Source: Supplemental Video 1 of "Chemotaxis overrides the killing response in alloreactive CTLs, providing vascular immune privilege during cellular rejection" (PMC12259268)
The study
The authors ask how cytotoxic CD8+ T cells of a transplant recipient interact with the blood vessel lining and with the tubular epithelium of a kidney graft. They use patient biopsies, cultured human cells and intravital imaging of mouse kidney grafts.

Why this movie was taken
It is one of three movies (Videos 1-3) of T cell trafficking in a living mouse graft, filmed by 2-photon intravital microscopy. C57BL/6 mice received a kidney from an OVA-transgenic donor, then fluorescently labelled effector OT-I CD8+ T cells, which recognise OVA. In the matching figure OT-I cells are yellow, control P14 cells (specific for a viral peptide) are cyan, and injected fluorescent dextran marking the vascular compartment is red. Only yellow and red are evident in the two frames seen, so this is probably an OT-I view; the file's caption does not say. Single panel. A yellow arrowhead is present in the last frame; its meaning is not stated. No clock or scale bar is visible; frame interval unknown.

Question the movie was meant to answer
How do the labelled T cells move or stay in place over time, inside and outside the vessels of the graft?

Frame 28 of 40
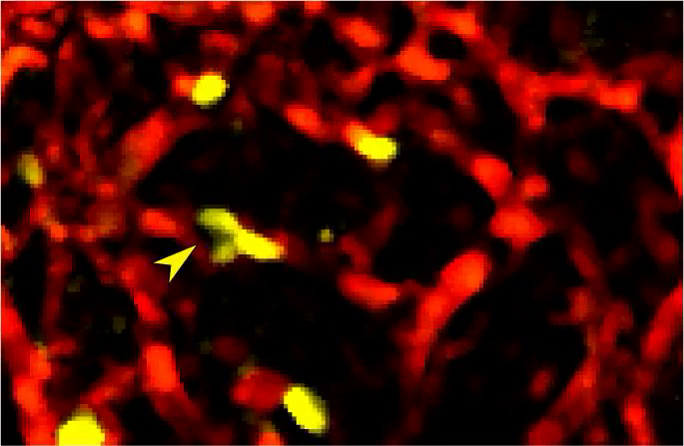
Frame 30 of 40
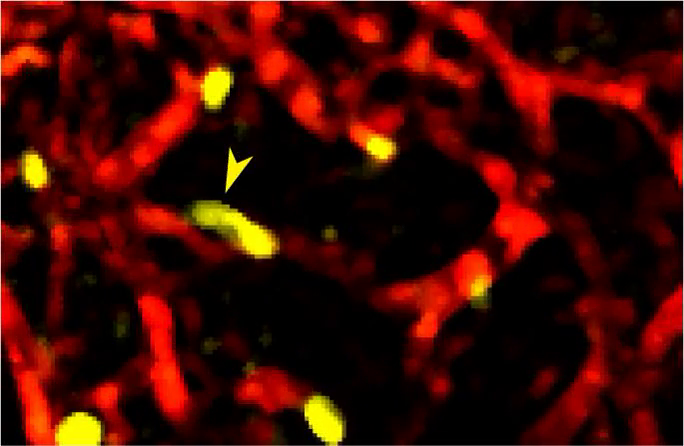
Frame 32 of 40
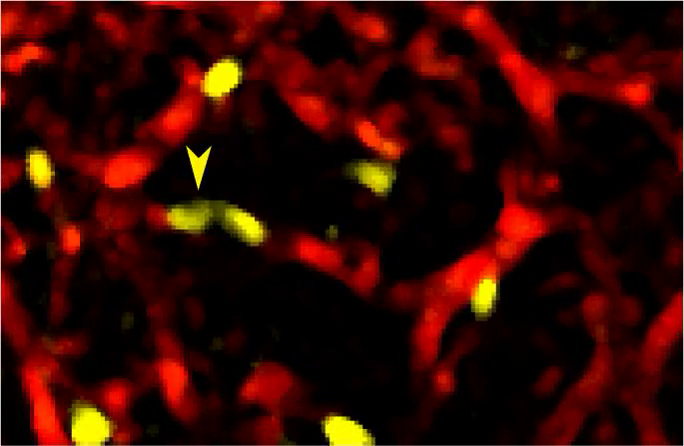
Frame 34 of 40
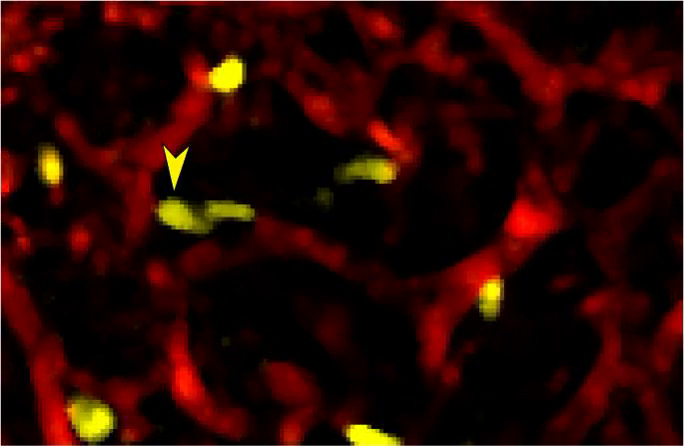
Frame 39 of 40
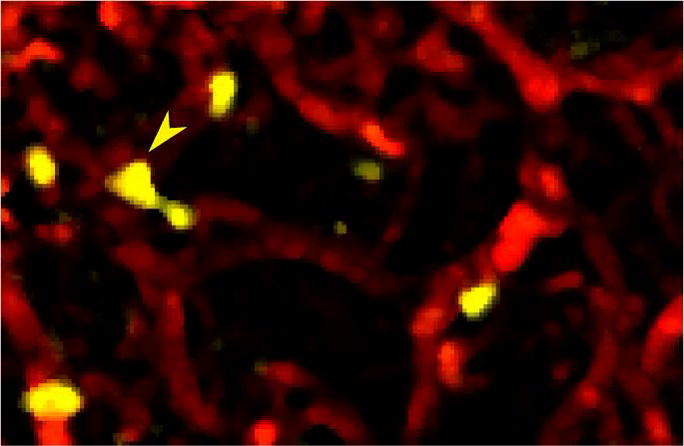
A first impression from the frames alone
Probable exit of the central cell survives a matched-depth test within the movie. Seen: two well-separated cells, the far-side cell at the field edge and the small cell beside the first junction, brighten and dim together (bright about 3-9, 16-22 and 30-40; dim about 10-14 and 23-29). The bright right arm of the junction recurs at about 4-6, 16-18 and 31-33. Inference: the optical plane returns to similar depths. At the first two returns the central cell fills its lumen. At the third, the lumen holds dextran and the label lies beside it. A small static speck in the unlabelled space also stays visible through 31-33. This argues better than the earlier notes against a pure focal swap, and makes lumen-to-outside transfer the leading reading. Known: effector T cells cross endothelium by squeezing through it. Not seen: the wall itself.

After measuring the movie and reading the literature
T cell probably stays inside a forked capillary
One T cell that seemed to leave a kidney capillary late in the movie is better explained as crawling into a side branch of the same vessel, which a shift of the focal plane partly hid for a few frames.

No test here can prove on which side of the wall the cell lies: the wall is unlabelled and the raw z-stack is not available. Everything below concerns one OT-I cell in one movie.

The first reader proposed that this cell leaves its capillary and that matched optical depth rules out focus. Part of the observation holds. Two separated cells blink together (Spearman 0.73), and dextran is missing behind the cell in all eight frames 31-38.

The matched-depth argument fails. The vessel network in the three windows is generally no more alike than in arbitrary pairs at similar lags (upper-right block 0.68-0.78 against 0.72 +/- 0.08; central 0.47-0.60 against 0.56 +/- 0.09), though a few blocks and pairs are slightly above average. Between frames 31 and 33 the upper-right field changes to a view not seen before (best earlier match 0.93 to 0.78) while both blinking cells stay bright. The static speck vanishes at 34-38, just when the cell looks most outside.

Anatomy gives a simpler account. The capillary forks before the left hub. The red arc below the cell at 34-36 is the lower limb, not a refilled lumen; at frame 40 both limbs are visible. Before the cell came, its place at frames 35-40 was more than half dextran-filled in 25 of 27 frames, and at frame 34 in 23 of 27. In the five best-matching earlier frames it was so in 4, 5 and 4 of 5 for cells 35, 36 and 37. Dextran touches its leading end at 34-37 and its trailing end again at 39-40. A captioned extravascular and a captioned intravascular cell, one each, mostly separate on this measure.

Evidence against this reading: at 31-33, the frames of the claim, the footprint was over half red in only 8/22, 12/23 and 14/24 frames; the leading end lacks dextran at 33; surroundings never match closely (0.65-0.78 for 35-37); and the footprint exceeds random placements only at the 90th-97th percentile. I therefore hold it at about 85%.

The supplement, read afterwards, titles this movie 'Intra-vascular OT-I cell'; the authors assigned compartments by eye to cells located in 3D. Luminal crawling and later exit of T cells in renal microvessels are known, as is CD8 transmigration into grafts. Nothing new remains.

Seen: failed depth match, overlap with a pre-existing tube, regained trailing dextran. Untested: position in depth, and focus shift as the cause. A second, smaller body near the top cell is a better exit candidate (over half red in 0-2 of 27 frames) but cannot be told from a focus swap.

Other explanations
1) Exit at about 30-37 with the cell staying outside, about 6%. For: missing trailing dextran 31-38, weak footprint at 31-33. Against: footprint over half red in 23-25 of 27 frames for 34-40, trailing contact regained at 39-40, speck lost with the focus shift, caption.
2) Brief exit and re-entry, or crawling along the outside of the upper limb, about 5%. No positive evidence beyond the same dark surround; a wall marker is needed.
3) The late body is partly a second cell brought in by the focus change, about 4%. For: at 35 the body is dim and its centroid jumps from 189 to 154. Against: small continuous centroid steps 28-34. It would not be an exit of the central cell.

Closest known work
Nearest: PMC12259268 (source, passages read): same movie and cell type, labelled intravascular and analysed as crawling. Nothing is left as new.
PMC5821889 (opened, passages): effector CD4 T cells crawl in glomerular capillaries; its introduction says T cells in renal interstitial microvessels crawl and then exit. Different T cell and vessel, no graft.
PMC12259266 (commentary, opened, passages): summarises the source and Walch et al. 2013 on antigen-dependent transmigration of graft-specific CD8 T cells in heart and kidney grafts. Walch was not found by search and not opened.

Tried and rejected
First block-matching script returned nothing, replaced by a check. Automatic speck tracking jumped to the large cell; a fixed registered position was used. My earlier statement that dextran touches both ends at 31-32 and the tail from 38 came from looking at brightened frames; the ring measure does not support it (trailing 0.06, 0.00 at 31-32 and 0.00 at 38), so it is withdrawn and narrowed to 39-40. I selected frames 13-15 for the footprint before; all eligible frames 1-27 are now counted. Another cell: a body below the top cell at 32-38 lies on tissue that was over half red in 2, 1, 1, 0, 0, 0 and 1 of 27 frames. It behaves as an extravascular body would and is a better exit candidate than the central cell, but it is one body, parts of its place were red in frames 1-2, and the focus shift coincides, so a swap of cells is not excluded.

